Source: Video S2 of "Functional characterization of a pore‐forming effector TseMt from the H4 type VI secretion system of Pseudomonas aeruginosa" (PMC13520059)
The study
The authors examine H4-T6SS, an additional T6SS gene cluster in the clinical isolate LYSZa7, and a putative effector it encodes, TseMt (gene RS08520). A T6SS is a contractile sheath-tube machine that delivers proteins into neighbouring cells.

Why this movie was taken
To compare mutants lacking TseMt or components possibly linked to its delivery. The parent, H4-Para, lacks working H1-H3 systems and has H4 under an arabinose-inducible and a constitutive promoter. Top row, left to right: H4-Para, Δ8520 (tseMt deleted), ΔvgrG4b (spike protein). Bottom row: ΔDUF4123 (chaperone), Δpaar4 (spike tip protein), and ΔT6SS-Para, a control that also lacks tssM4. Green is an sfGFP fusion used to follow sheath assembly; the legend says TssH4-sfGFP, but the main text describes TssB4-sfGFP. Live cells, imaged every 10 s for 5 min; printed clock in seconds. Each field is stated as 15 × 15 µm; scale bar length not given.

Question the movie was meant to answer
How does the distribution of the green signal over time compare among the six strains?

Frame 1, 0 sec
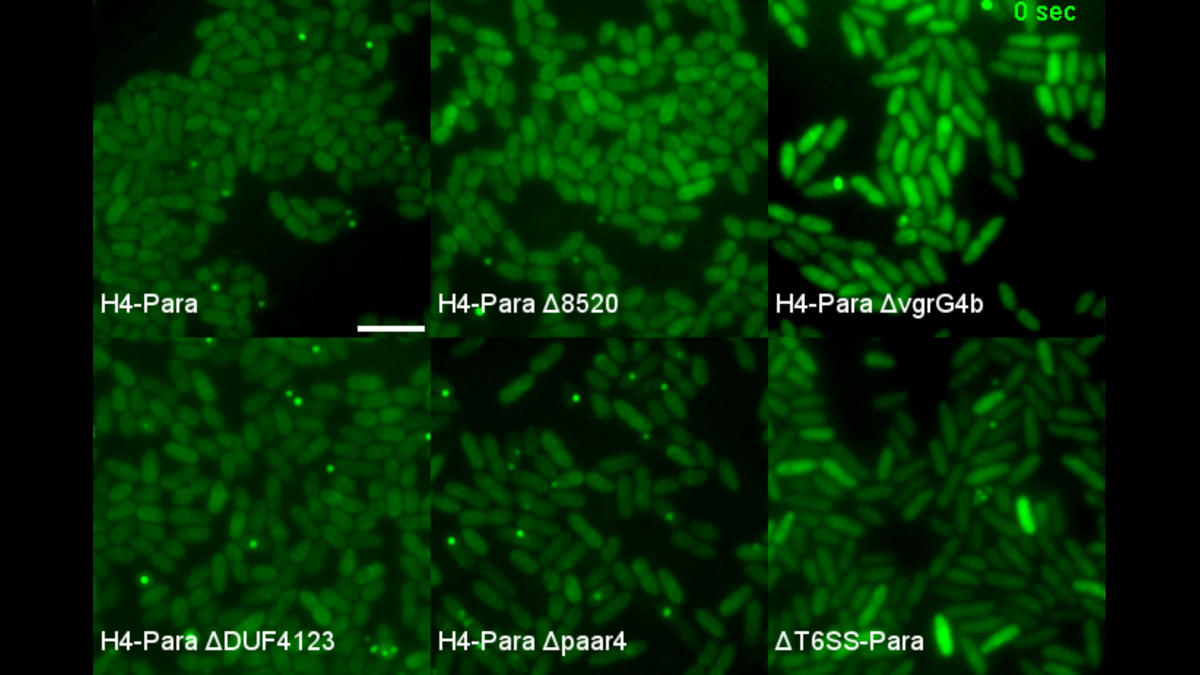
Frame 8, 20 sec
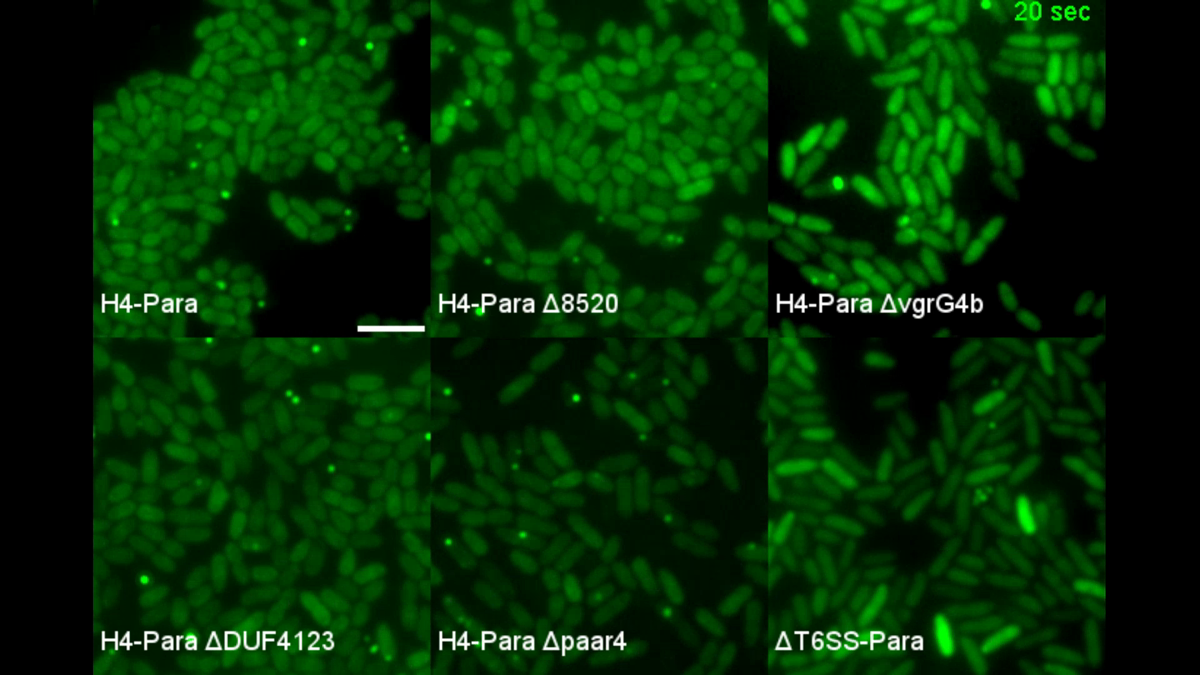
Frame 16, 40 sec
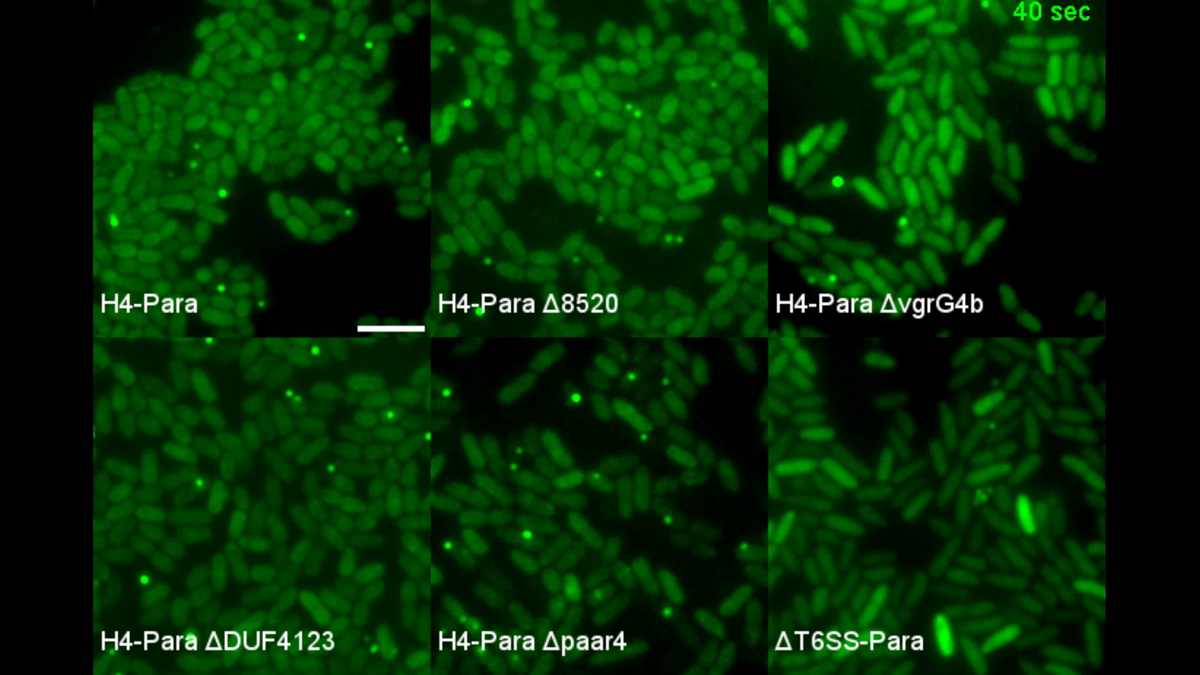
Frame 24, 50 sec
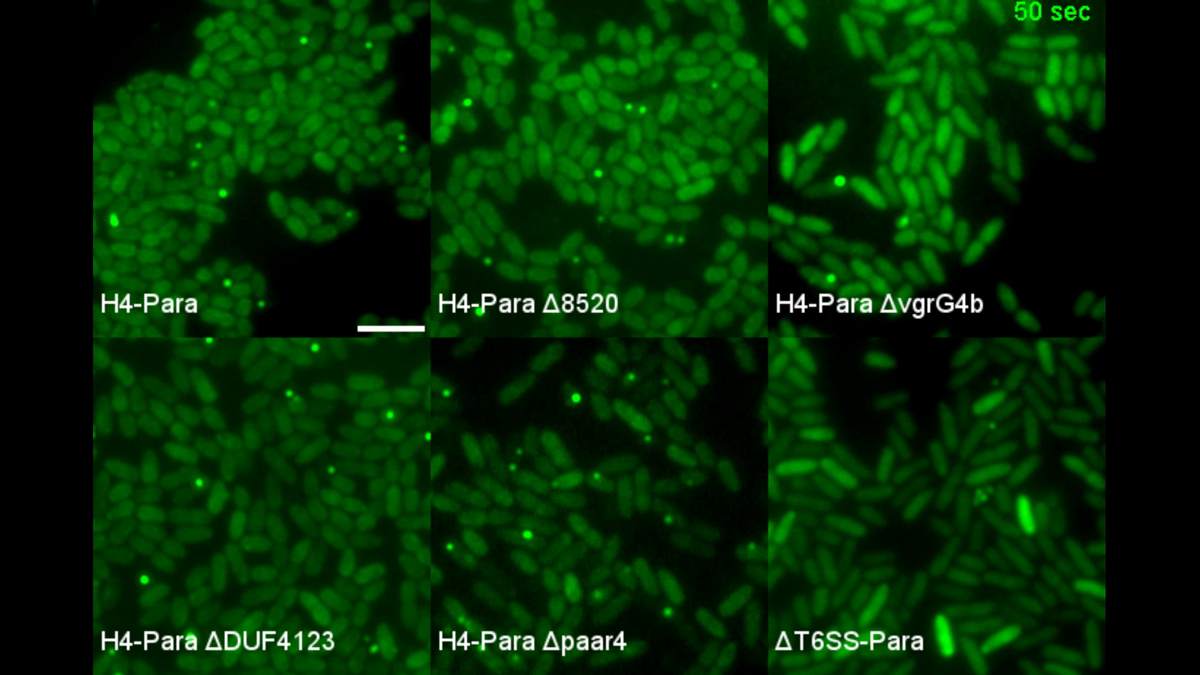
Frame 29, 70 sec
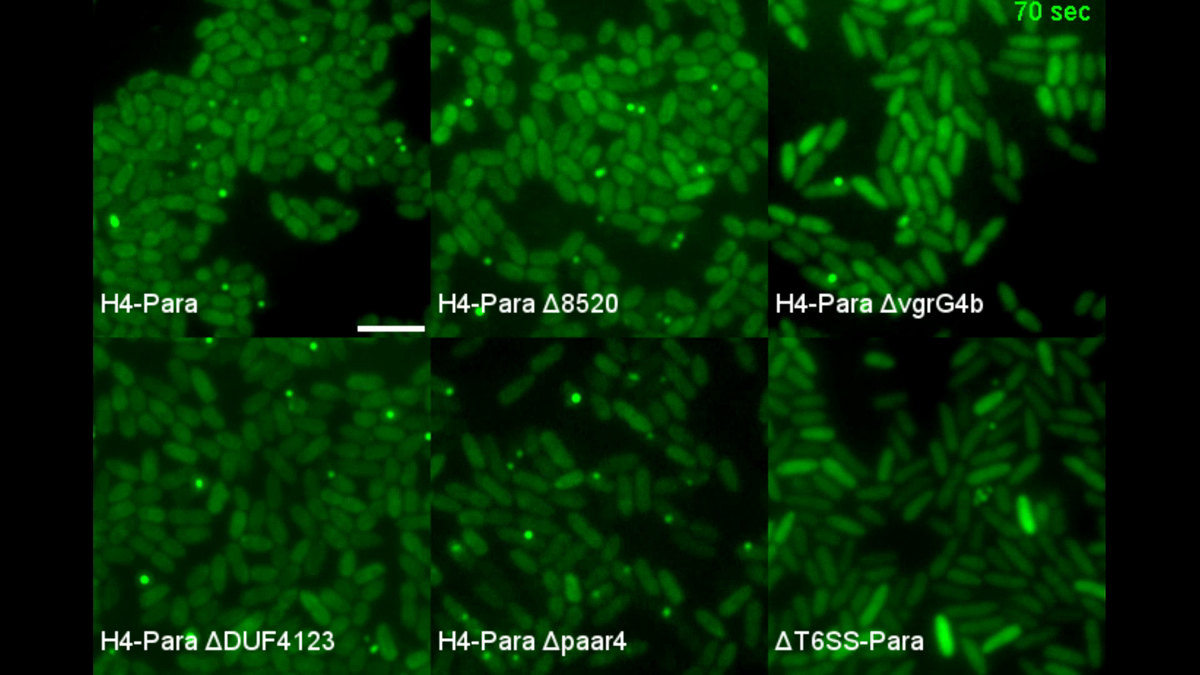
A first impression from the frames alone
A whole-cell cycle: one focus draws in most of the diffuse pool, then releases it, with an abrupt end. Seen: the cytoplasm falls to about a third of its starting signal by 40 s beside a stationary, intense focus. From 50 s it refills while the focus shrinks. At 70 s the focus is still compact and bright, by 80 s it is essentially gone, and diffuse signal is about 2.5 times its low. Neighbouring cells do not follow. Established: ClpV/TssH binds contracted sheaths and recycles them. Inference: most of one cell's fusion protein cycles reversibly through a single structure without VgrG4b, so this is not a permanent aggregate. The slow filling and faster final loss suggest a cooperative or switch-like disassembly step. If one sheath can absorb this much TssH4, recycling capacity could limit how many machines a cell runs.

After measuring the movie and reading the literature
One spot borrows, then returns, a cell's protein
In one bacterium, most of a recycling protein appears to gather at a single spot and then return to the cell interior within about 90 seconds, with a steady rather than abrupt return.

The strong event is one cell: 1 of 11 focus-bearing cells measured. The tests that would settle its cause, two-colour imaging of sheath and TssH4, photobleaching and unclipped data, cannot be run on this movie.

Bacteria armed with a type VI secretion system recycle each fired sheath with an ATPase, TssH (ClpV). The strain table lists TssH4-sfGFP for the delta-vgrG4b strain, so the green signal should report recycling rather than sheath building. The paper's labels are not consistent for every strain.

What is seen is clear. The diffuse signal falls from 82 to 32 grey levels in 40 s beside a stationary bright spot, then returns to 80 by 80 s and 87 by 90 s. Fifty-four quiet cells in the panel changed by 0.00 +/- 0.04, against 0.54 here. Drift is at most 0.2 px, and the cytoplasm refills while the panel bleaches. Fitting the unclipped flanks puts about 48% of the signal in the compact spot, or 70% with its halo. The total is within about 21% of its later level from 40 s, but reads 13-43% high before that, so conservation is only approximate.

Two of the reader's claims fail. Filling is not slower than loss (cytoplasm -0.12 against +0.16 per 10 s), although the start was missed. Nor is the end abrupt: bound signal falls along a line (SSE 0.011, against 0.054 for an exponential; six points). Clipping hides the early decline. A cooperative switch is not supported.

Evidence for a general rule is mixed. Distal cytoplasm dipped 15-24% in 4 of 4 hand-picked H4-Para cells, 9-10% in 2 of 2 delta8520 cells, 7% in a second delta-vgrG4b cell and weakly in 3 of 3 delta-paar4 cells. A panel-wide test found no drawdown in H4-Para or delta8520 as a group. No focus among 95 tssM4-null cells was active, which argues against an aggregate, but static puncta exist there and that panel's fusion is uncertain. Video S1 shows TssB4, mainly as persistent rods, so it cannot repeat the event.

The best reading is ordinary TssH4 recycling at a contracted sheath. Activity without VgrG4b is expected, as the paper reports normal assembly and secretion. I found no recycling kinetics in the passages read. The nearest paper opened, on Serratia, already reports TssH foci cycling between focal and diffuse states. What remains new is the share of one cell's pool, an estimate from one cell; whether that limits firing is untested.

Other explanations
1. Reversible condensate or aggregate of the fusion, not on a sheath: about 12%. For: round and very bright, tssH4 behind a strong constitutive promoter, static puncta in the null panel. Against: full return within about 50 s; no active focus among 95 null cells. That control is weakened because the strain rows read do not clearly list a TssH4 version of the null with the inducible promoter. 2. The reporter is TssB4 and this is sheath assembly, contraction and disassembly: about 6%. For: long-to-round shape change; labels in the paper are inconsistent (the delta-DUF4123 and delta-tseMt rows refer to tssB4_sfGFP). Against: the delta-vgrG4b row says tssH4, and Video S1 TssB4 looks different. 3. Focus shift, drift, bleaching or clipping: about 2%. Against: quiet neighbours steady, drift 0.2 px or less, cytoplasm rises while the panel bleaches. Clipping does explain the seemingly abrupt end. 4. Two sheaths processed in turn, a variant of the best explanation: not excluded; the spot's long axis changes between 20 and 30 s.

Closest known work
Nearest: PMC4594159 (opened, keyword passages): Serratia TssH-mCherry; bright TssH foci sometimes cycle between focal and diffuse fluorescence, and TssH foci colocalise with TssB. Same: protein and reversible cycling. Left as new: another system (P. aeruginosa H4), a strain without VgrG4b, and a per-cell estimate of the share bound, from one cell. PMC5481754 (opened, passages): Francisella ClpB cycles between uniform cytosolic and punctate, dependent on pdpB, at contracted sheaths; differs in protein. PMC5511345 (opened, passages): Vibrio; ClpV disassembles contracted sheaths; no sheaths without VgrG2. PMC4632598 (opened, passages): review; ClpV-dependent disassembly over tens of seconds. PMC6394029 (opened, passages): ClpV foci need T6SS parts in P. aeruginosa, Vibrio and Serratia. One targeted search for ClpV pool depletion returned nothing reporting it by title or opening; paywalled work was not reachable.

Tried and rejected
Panel-wide correlation of changes: quiet cells also gave -0.3 to -0.5 because the two measures share noise, so not used. Own-cell v other-cell correlation, median: H4-Para 0.18 (18 active cells), delta8520 -0.03 (17), delta-vgrG4b -0.23 (10), delta-paar4 -0.35 (23), delta-DUF4123 -0.68 (7), nulls near 0; median depletion -3%, -1%, 3%, 6%, 12%. This goes against a general drawdown; focus pixels contaminate it in small cells. The distal-cytoplasm reanalysis avoids that but used 10 hand-picked cells. A sum of displayed pixels underestimates the focus because of clipping, and a free Gaussian fit failed once the focus faded, so a template fit was used. An unbiased distal-cytoplasm test over every active cell, and a check of the flux against the clipping threshold, were not run.

